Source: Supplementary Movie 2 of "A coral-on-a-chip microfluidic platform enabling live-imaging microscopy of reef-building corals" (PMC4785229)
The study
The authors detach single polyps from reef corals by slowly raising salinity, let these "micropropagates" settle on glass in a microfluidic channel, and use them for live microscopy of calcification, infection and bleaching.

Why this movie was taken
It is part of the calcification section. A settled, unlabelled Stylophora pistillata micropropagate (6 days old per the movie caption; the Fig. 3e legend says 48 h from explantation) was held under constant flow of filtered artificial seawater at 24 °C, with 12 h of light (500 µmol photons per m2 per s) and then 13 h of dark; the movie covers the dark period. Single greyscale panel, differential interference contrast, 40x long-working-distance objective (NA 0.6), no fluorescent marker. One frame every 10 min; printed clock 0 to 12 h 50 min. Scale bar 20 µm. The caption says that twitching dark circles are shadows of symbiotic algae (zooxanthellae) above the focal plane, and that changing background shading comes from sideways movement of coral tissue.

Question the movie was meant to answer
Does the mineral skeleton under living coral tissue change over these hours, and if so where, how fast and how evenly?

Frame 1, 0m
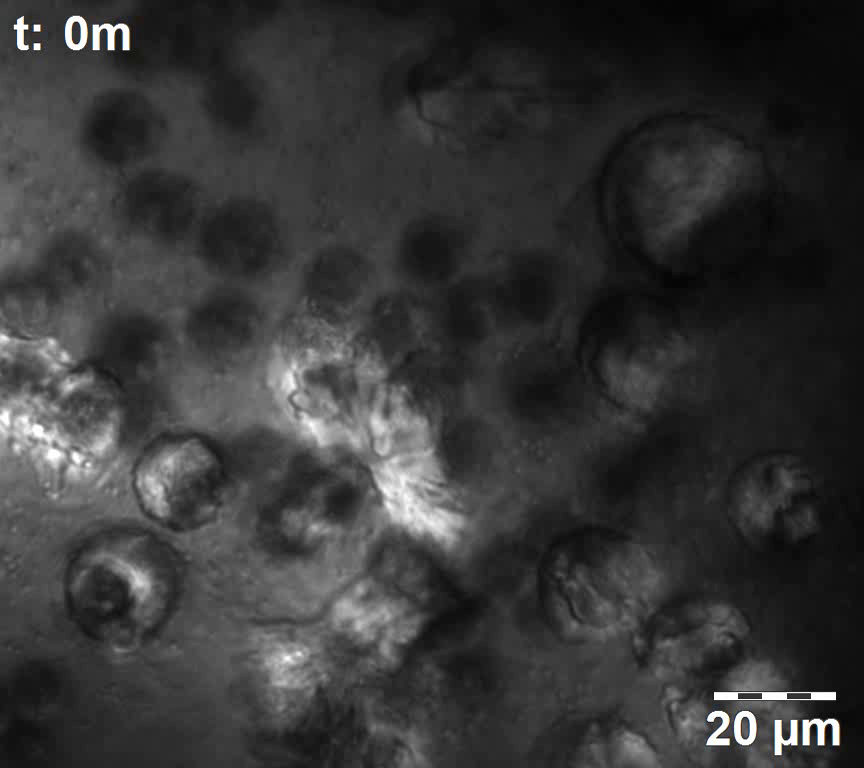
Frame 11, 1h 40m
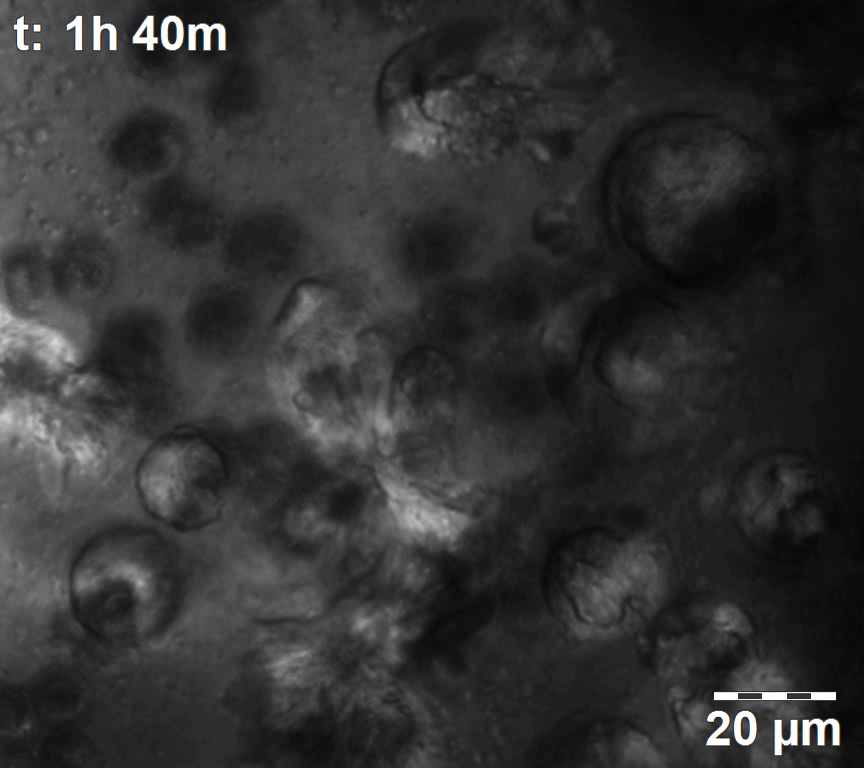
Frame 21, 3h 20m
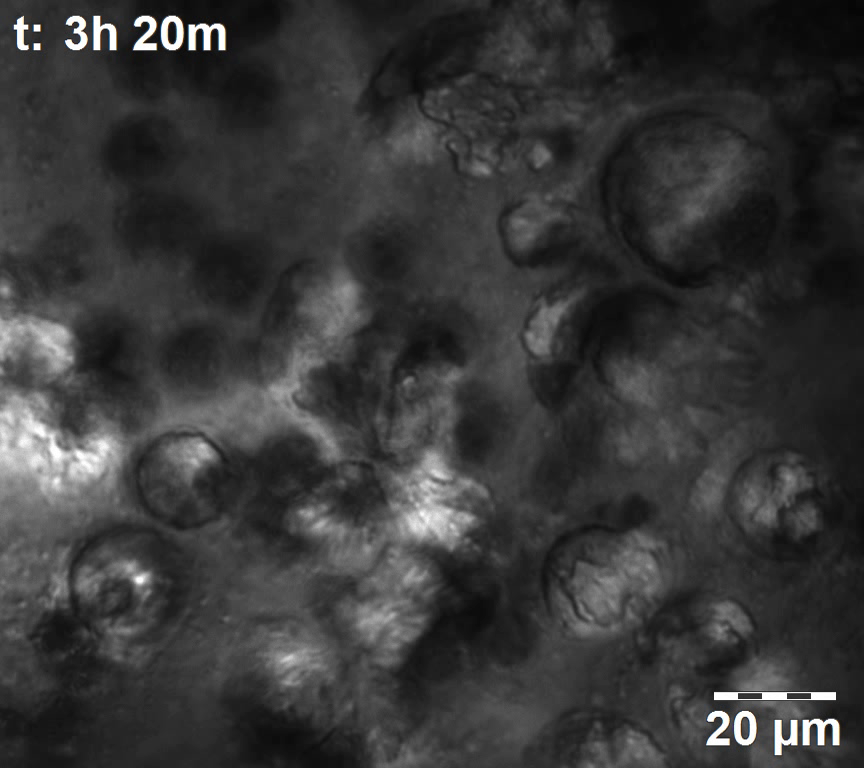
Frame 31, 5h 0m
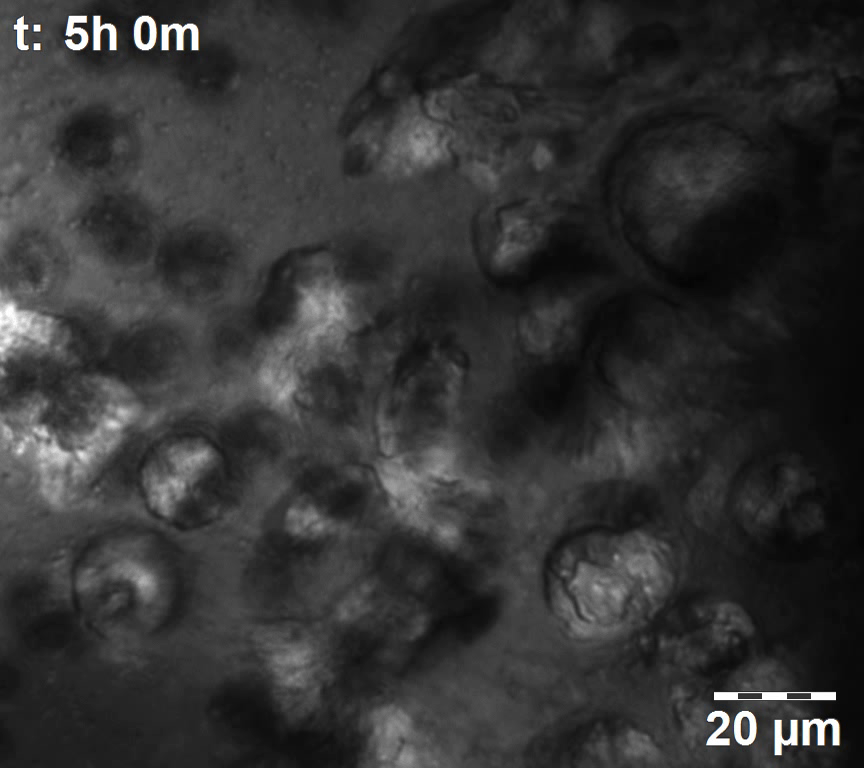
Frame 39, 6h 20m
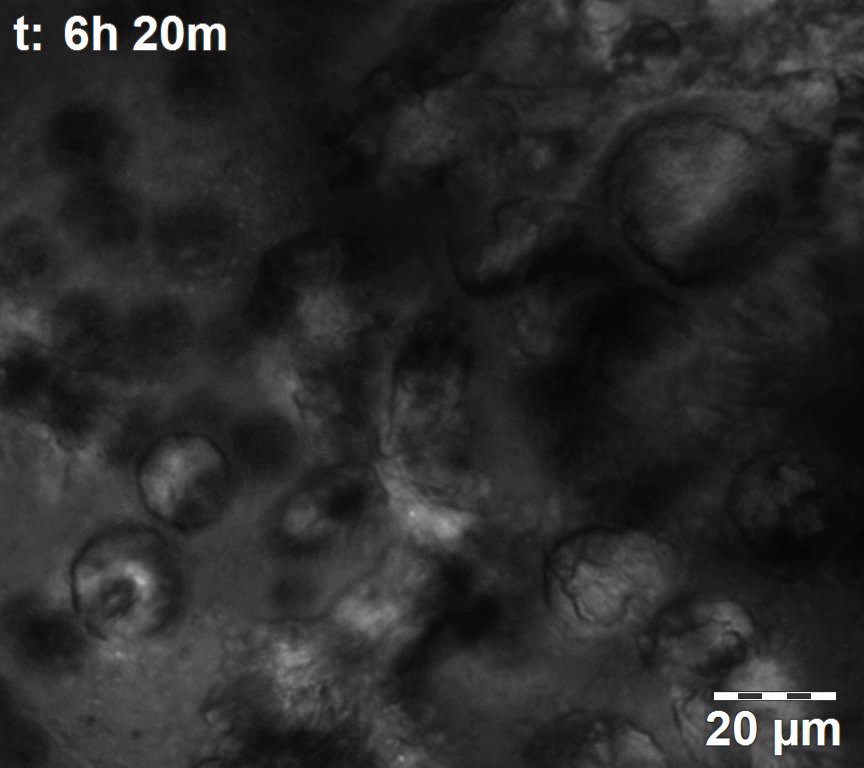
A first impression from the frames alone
Smooth spheres stay the same width beside open glass while nearby angular crystals extend all night. Frames: both small spheres keep their rims (about 14 and 18 µm) for 12h 50m, with free glass around them. Faces a few tens of µm away advance at roughly 1.5 to 4 µm per hour. Lack of space cannot explain this arrest. Inference: the spheres may be finished or matrix-capped spherulites, a different mineral phase, poorly supplied by the cells above them, or thickening only along the optical axis. That makes three control levels possible: crystal surface, local cells, or geometry.

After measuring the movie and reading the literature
Two round bodies stay fixed while crystals advance
During one night of filming under a young coral polyp, two round bodies stuck to the glass kept the same width to within a few tenths of a micrometre, while crystal fronts elsewhere in the same view advanced by several micrometres, half of them stopping by 7 hours.

Several tests this claim needs are missing or failed. Nothing here shows what the spheres are made of, how tall they are, or whether they grow by day. A control in which I expanded the images artificially passed for the two spheres the first reader named, but failed for three further round bodies. The claim I keep concerns two bodies of seven in view, in one field and one night.

Those two are steady. Sphere A measures 15.2 µm at start and end, and sphere B 18.3 and 18.2 µm. The intervals on their slopes include zero and exclude a diameter increase above about 0.012 µm per hour, while artificial growth of 0.05 µm per hour in radius was recovered in both. One exception is a blurred band on one side of B, 1.3 µm further out by mid-movie and then unchanged. It could be defocus or slight accretion. Interiors stay recognisable, but so do those of older deposits that are not spherical, so this does not single out spheres.

In the same frames a block near the large sphere F advances at roughly 3 µm per hour. The statement that angular crystals extend all night does not hold. Of six early fronts, three stop by about 7 h, and only the upper-left deposit is seen moving to about 12 h. At least two of the three may have met neighbouring deposit, so their stopping does not prove a built-in limit.

The simplest reading is that A and B are older deposits that had finished or paused. I give this about even odds. Growth upward, bodies that are not mineral, or a resistant surface remain possible. Crystals appear beside D and G, which speaks against poor local supply there, but those rims are not validated and D itself gains a corner and an attached crystal.

The paper already describes intermittent growth in this movie, with crystals as close as 10 µm behaving differently, and Fig. 3e prints the apparently unchanged spheres without marking them. In Acropora primary polyps, live imaging showed some crystals growing while others ceased at smaller sizes, cause unknown. What remains new is a measured bound for two round bodies in a Stylophora micropropagate. The other movies cannot test it. Z-stacks, Raman, and calcein pulses through light and dark on the same spheres would settle the cause.

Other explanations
1. Thickening only along the optical axis: about 15%. For: one focal plane, so height is invisible. Against: stable interior texture, though texture is a weak test of height.
2. Non-coral or non-mineral bodies (debris, vesicles, droplets): about 20%. For: round, inert, untested identity. Against: fixed to the substrate, rough rims, inclusions in C.
3. A distinct growth-resistant surface (other mineral phase or organic cap): about 10%. For: crystals appear beside D and G while those outlines look unchanged. Against: no composition data; D gains a corner and an attached crystal.
4. Poor supply by cells above: about 5% as the main cause; open for A and B, away from the main fronts; unlikely for D and G, with new crystals at or within a few µm of them.
The block at F is first seen about 8 µm from the rim on its line.
5. Light-only growth: compatible with the best explanation, untested because only the dark was filmed. Fig. 2g rings are read by the authors as possibly diel.
6. Insensitive measurement: rejected for A and B, not for C, D and F.

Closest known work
PMC5627507 (nearest; passages opened; its figures not viewed): live calcein imaging of Acropora primary polyps; some crystals grew continuously while others ceased at smaller sizes, cause left open. Same: static and growing crystals together under live tissue. Differs: aposymbiotic larval recruits, calcein confocal.
PMC4785229 (source; passages and figures opened): same movie, general statement of uneven, intermittent growth.
PMC3103511 (passages opened): S. pistillata on coverslips, isolated crystals of various shapes join into a sheet; no stopping result in the passages read.
PMC5951882 (passages opened): early mineral in S. pistillata larvae; no sphere time course in the passages read.
Left as new: a measured bound on sideways growth of two round bodies in one Stylophora micropropagate.

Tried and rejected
- Rim fits of C, D and F as evidence: withdrawn after the fixed-window control failed. The earlier control moved the search window with the growth put in, which flattered the fit.
- Older non-spherical edges as static controls: withdrawn, no trackable edge.
- Automatic edge tracking locked onto fixed internal edges for several lines, including the crystal above D, centre top and upper-left tip; their timing is read by eye from kymographs.
- DIC shading gradient as an index test: mixed angles.
- Drift for box E locked onto the scale bar.

